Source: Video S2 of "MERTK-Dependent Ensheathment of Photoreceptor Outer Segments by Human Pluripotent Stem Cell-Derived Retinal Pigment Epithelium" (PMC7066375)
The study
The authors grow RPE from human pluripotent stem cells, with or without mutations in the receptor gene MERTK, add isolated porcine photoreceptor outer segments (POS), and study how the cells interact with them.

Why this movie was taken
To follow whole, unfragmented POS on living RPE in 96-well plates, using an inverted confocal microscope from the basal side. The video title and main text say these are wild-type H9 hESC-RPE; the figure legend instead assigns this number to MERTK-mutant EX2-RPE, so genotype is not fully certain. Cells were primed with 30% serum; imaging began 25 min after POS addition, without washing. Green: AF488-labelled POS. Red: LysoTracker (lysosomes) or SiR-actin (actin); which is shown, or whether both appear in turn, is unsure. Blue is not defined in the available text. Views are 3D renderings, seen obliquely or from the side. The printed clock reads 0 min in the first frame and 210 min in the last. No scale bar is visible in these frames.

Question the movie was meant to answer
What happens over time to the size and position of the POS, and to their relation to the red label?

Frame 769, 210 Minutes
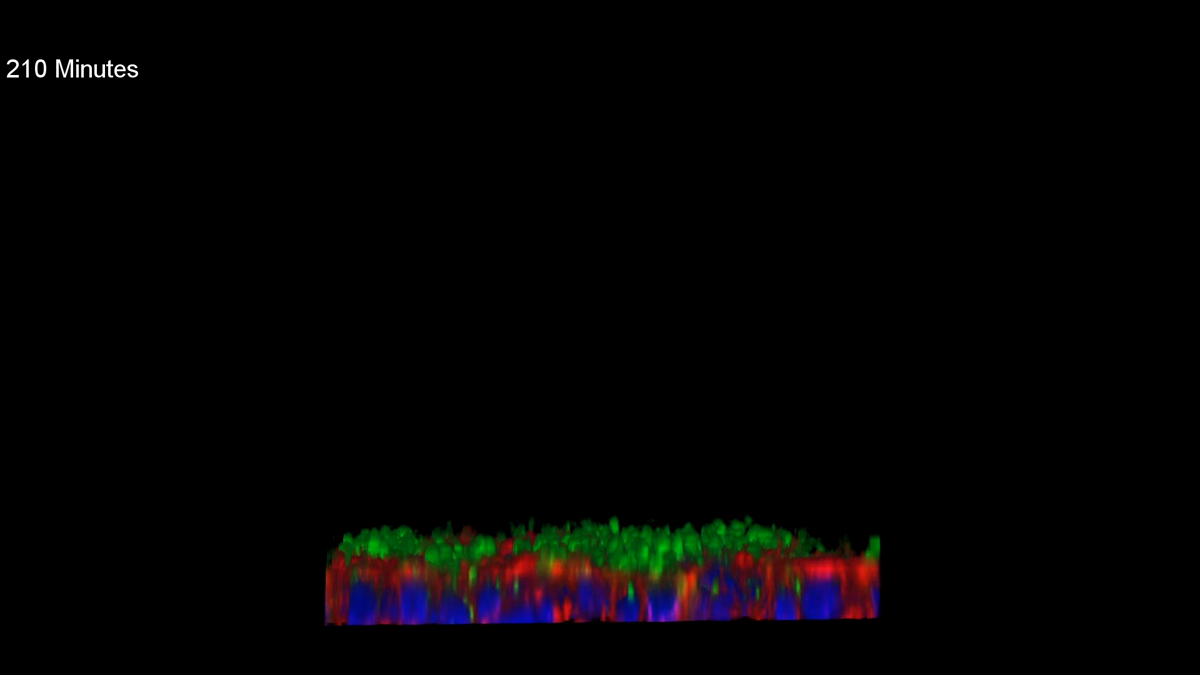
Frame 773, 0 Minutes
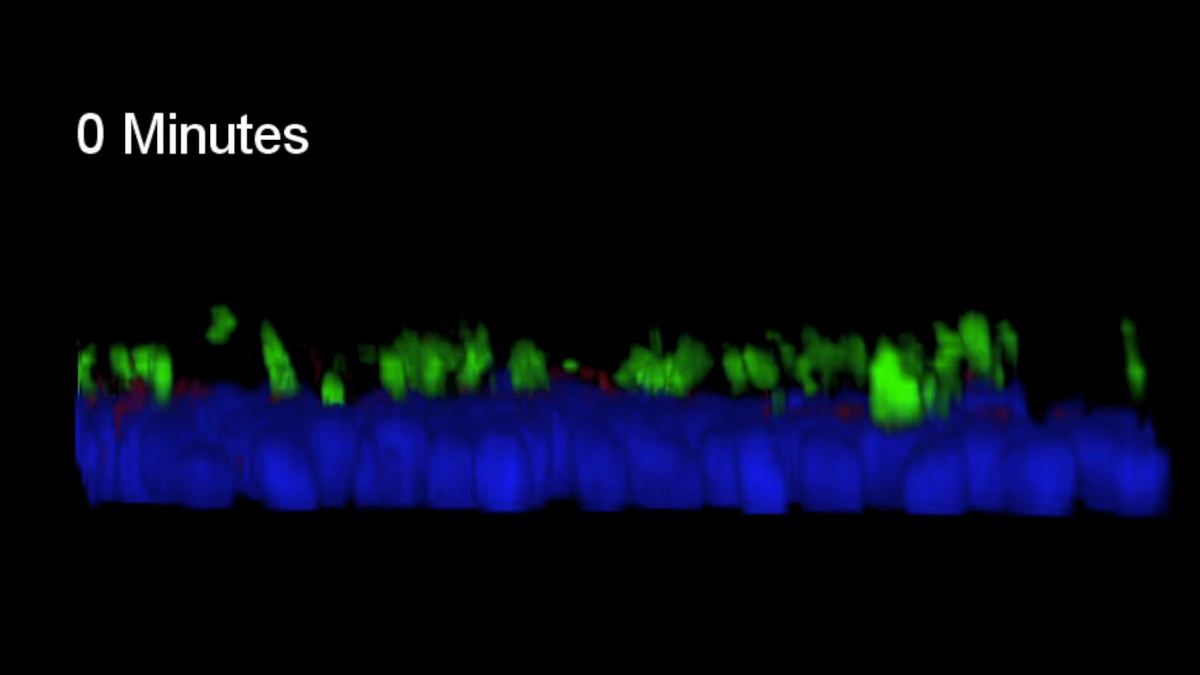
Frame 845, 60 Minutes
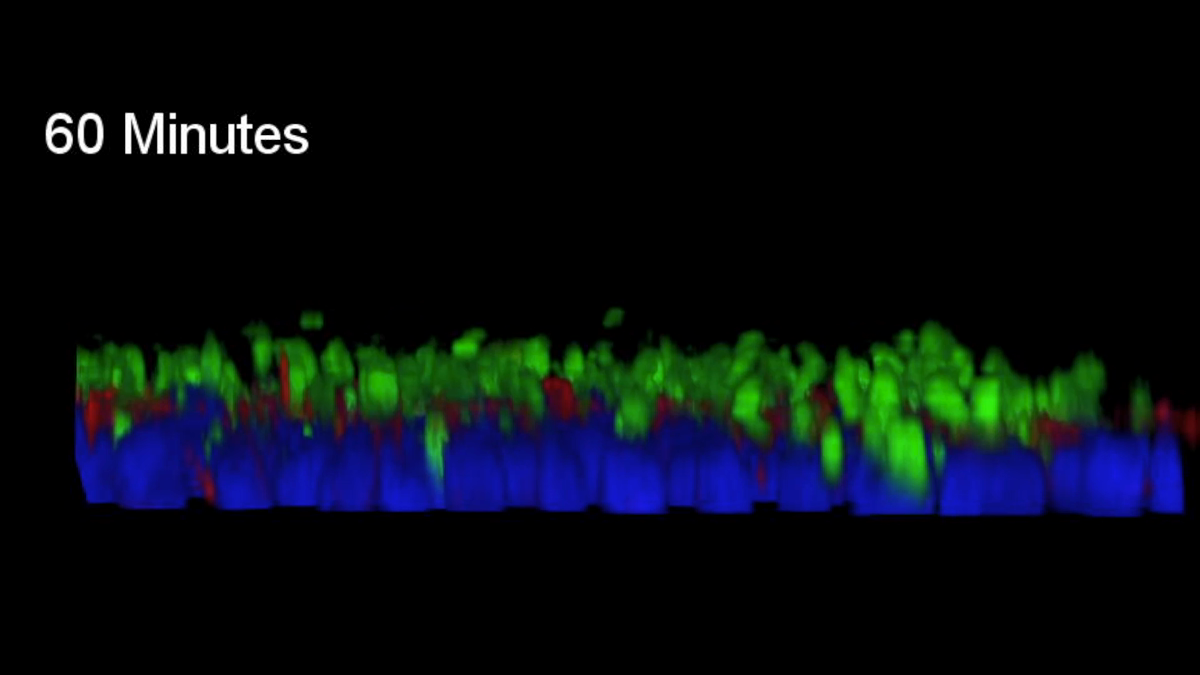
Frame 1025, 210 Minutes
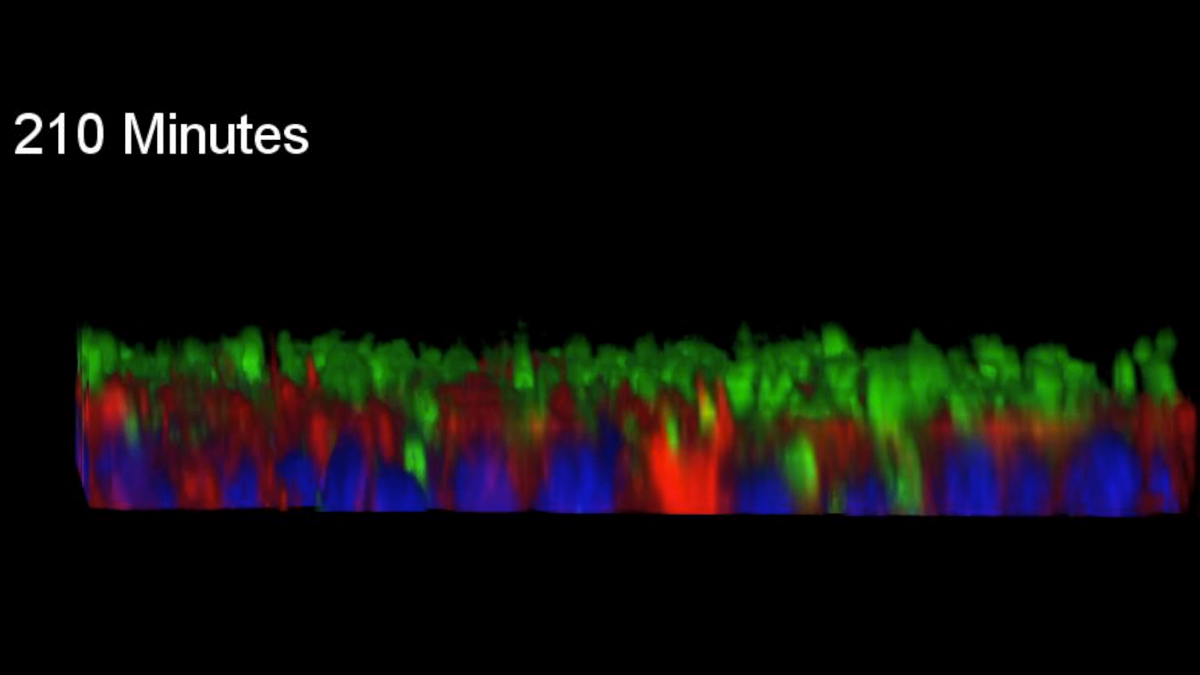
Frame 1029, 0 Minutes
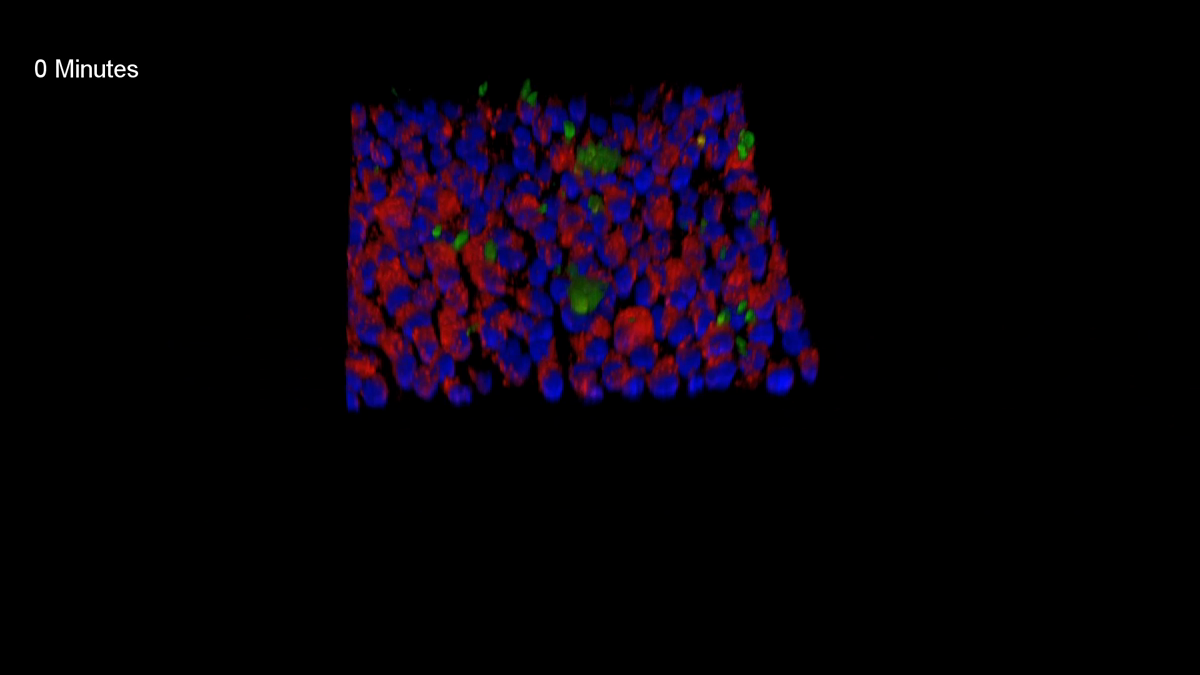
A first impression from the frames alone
A single cell-sized actin column becomes a two-pronged goblet, and POS later lie against it. Seen: one actin-bright column appears by about 110 minutes, spans the sheet from base to apical border and widens into two prongs by about 160. Small POS lie between or against the prongs by 185 to 210, one overlapping actin. No other position in this view brightens this much. Known: RPE phagocytic cups are normally much closer to the size of the cargo. Inference: it could be a contracting or dying cell, a cell cut by the edge of the imaged volume so that its lateral cortex forms the prongs, or an unusually large actin-based uptake structure. Its growth precedes visible POS there, which favours the first two.

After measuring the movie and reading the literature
An actin-bright "goblet" cut by the image edge
In one side view, one cell-sized actin-bright body grows over about two hours and gains two upright prongs that small outer-segment pieces later touch; seen from below it is very probably a fringed actin patch sliced by the edge of the imaged block, and the paper prints this same body as its example of uptake.

First, the limits. This is one body in one field of about 158 nuclei. No raw stack beyond the edge, death marker, inhibitor or POS-free actin movie is available, so what makes it grow is untested.

The observation holds. In the close side view of wild-type hESC-RPE labelled with SiR-actin, a faint spot appears between two nuclei at about 84 min, reaches the base by about 107-114 min, then broadens. Two upright prongs are clear by eye by about 150-160 min; automatic peak finding did not give a stable pair. Small POS overlap the left prong from about 184 min and the right from about 199 min. All red in the sheet rises during the movie. This site outruns it until about 122 min, then the sheet partly catches up, leaving it about twice as bright as the next brightest place in the band.

The movie's basal view largely settles the shape. A red patch grows on the lower field edge over the same period, from 28 to 878 pixels, with a fringed inner margin and no visible nucleus. Matching the two views by POS alone, body masked, gives r 0.79 for that edge mirrored, as a view from below should be, against 0.48 or less for the other edges and 0.38 unmirrored; nuclear signal alone does not decide. The column is therefore very probably a body sliced by the edge of the imaged block. That, with depth blur, would explain the solid goblet; this part is inference. Slicing does not explain growth. At the end it is the only nucleus-scale body above a high red threshold, but one of three at a lower one, so it is an extreme, not a class of its own.

Its nature stays open. An ordinary basal or lateral actin fan is most likely. A dying or extruding cell is possible, as in MDCK cells, but no dying nucleus is seen. Uneven dye loading may contribute. A giant uptake structure is less likely, because the body began 85-100 min before prong contact and is nuclear-sized, whereas known cups form beneath bound POS. Against my own reading, POS-actin overlap at 200-208 min was highest here of ten windows, which fits real late POS entry, although bright red favours that measure.

The source paper prints this body in Figure 7D at 170-205 min, arrowed as internalization taking about 30 min. The passages read do not mention its earlier growth, its rank or its edge position. The supplement's legend and the movie overlay both say hESC-RPE.

The finding is thus already in the paper. What remains is a caution about one printed example.

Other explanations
1. Dying or extruding cell, or neighbours closing beneath one (0.25). For: local actin gain in a nucleus-free gap; fringed basal margin like MDCK basal lamellipodia. Against: no condensed nucleus or expelled body in the visible part; about 2 h of growth against about 30 min basal sealing in MDCK. The cell's centre may lie outside the field. No death marker.
2. Faster SiR-actin loading or retention in one cell (0.15 as main cause). For: whole-sheet red ramp, falling ratio after 122 min, bright cells in two other SiR-actin movies. Against: the patch also widens and changes shape.
3. Unusually large actin uptake structure (0.10). For: late POS arrival and the highest red-green overlap of 10 windows at 200-208 min. Against: nuclear-sized, reaches the base, began about 85-100 min before prong contact; known RPE cups form beneath already bound POS. POS did already cover the apical surface, so earlier contact above it is not excluded.
4. Rendering or splice artefact (0.03). Against: present in two separately rendered views and in the printed figure; their time-course r of 0.95 is inflated by the shared ramp.

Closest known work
Nearest: PMC7066375 (source, opened in passages): same body, same POS contacts, read as internalization. Left as new: its start about 85-100 min before those contacts, its rank in the field and its position on the volume edge. PMC8394172 (opened in passages): RPE F-actin cups form beneath bound POS and differ from stress fibres; this body is nuclear-sized and began before prong contact. PMC7810754 (opened in passages): basal lamellipodia and purse-string around apoptotic MDCK cells; similar fringed basal actin, but no death marker here and a different epithelium. Abstract only: PMC12684325 (natural-product actin probes can alter actin), PMC7724476 (hRPE phagocytosis screen).

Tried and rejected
My earlier statement that POS were not enriched at the column is withdrawn: it rested on windows of unequal depth and width. Equal windows lower in the sheet show late POS arrival and the highest actin overlap of 10 windows at 200-208 min, though total green is still higher at the bulky clump. The first en-face strip lay below the field and picked up the caption; discarded, re-measured. All-channel matching (r 0.61 against 0.30) was partly circular because it included the bright body; repeated with it masked and with other edges as controls. Half-rise times differ between views (142 against 102 min) because display transfer differs; not used. Automatic prong counting was unstable. The wide side view shows no matching column and probably faces another edge (inference). Apparent widening of the gap between nuclei is confounded by fading blue and drift.

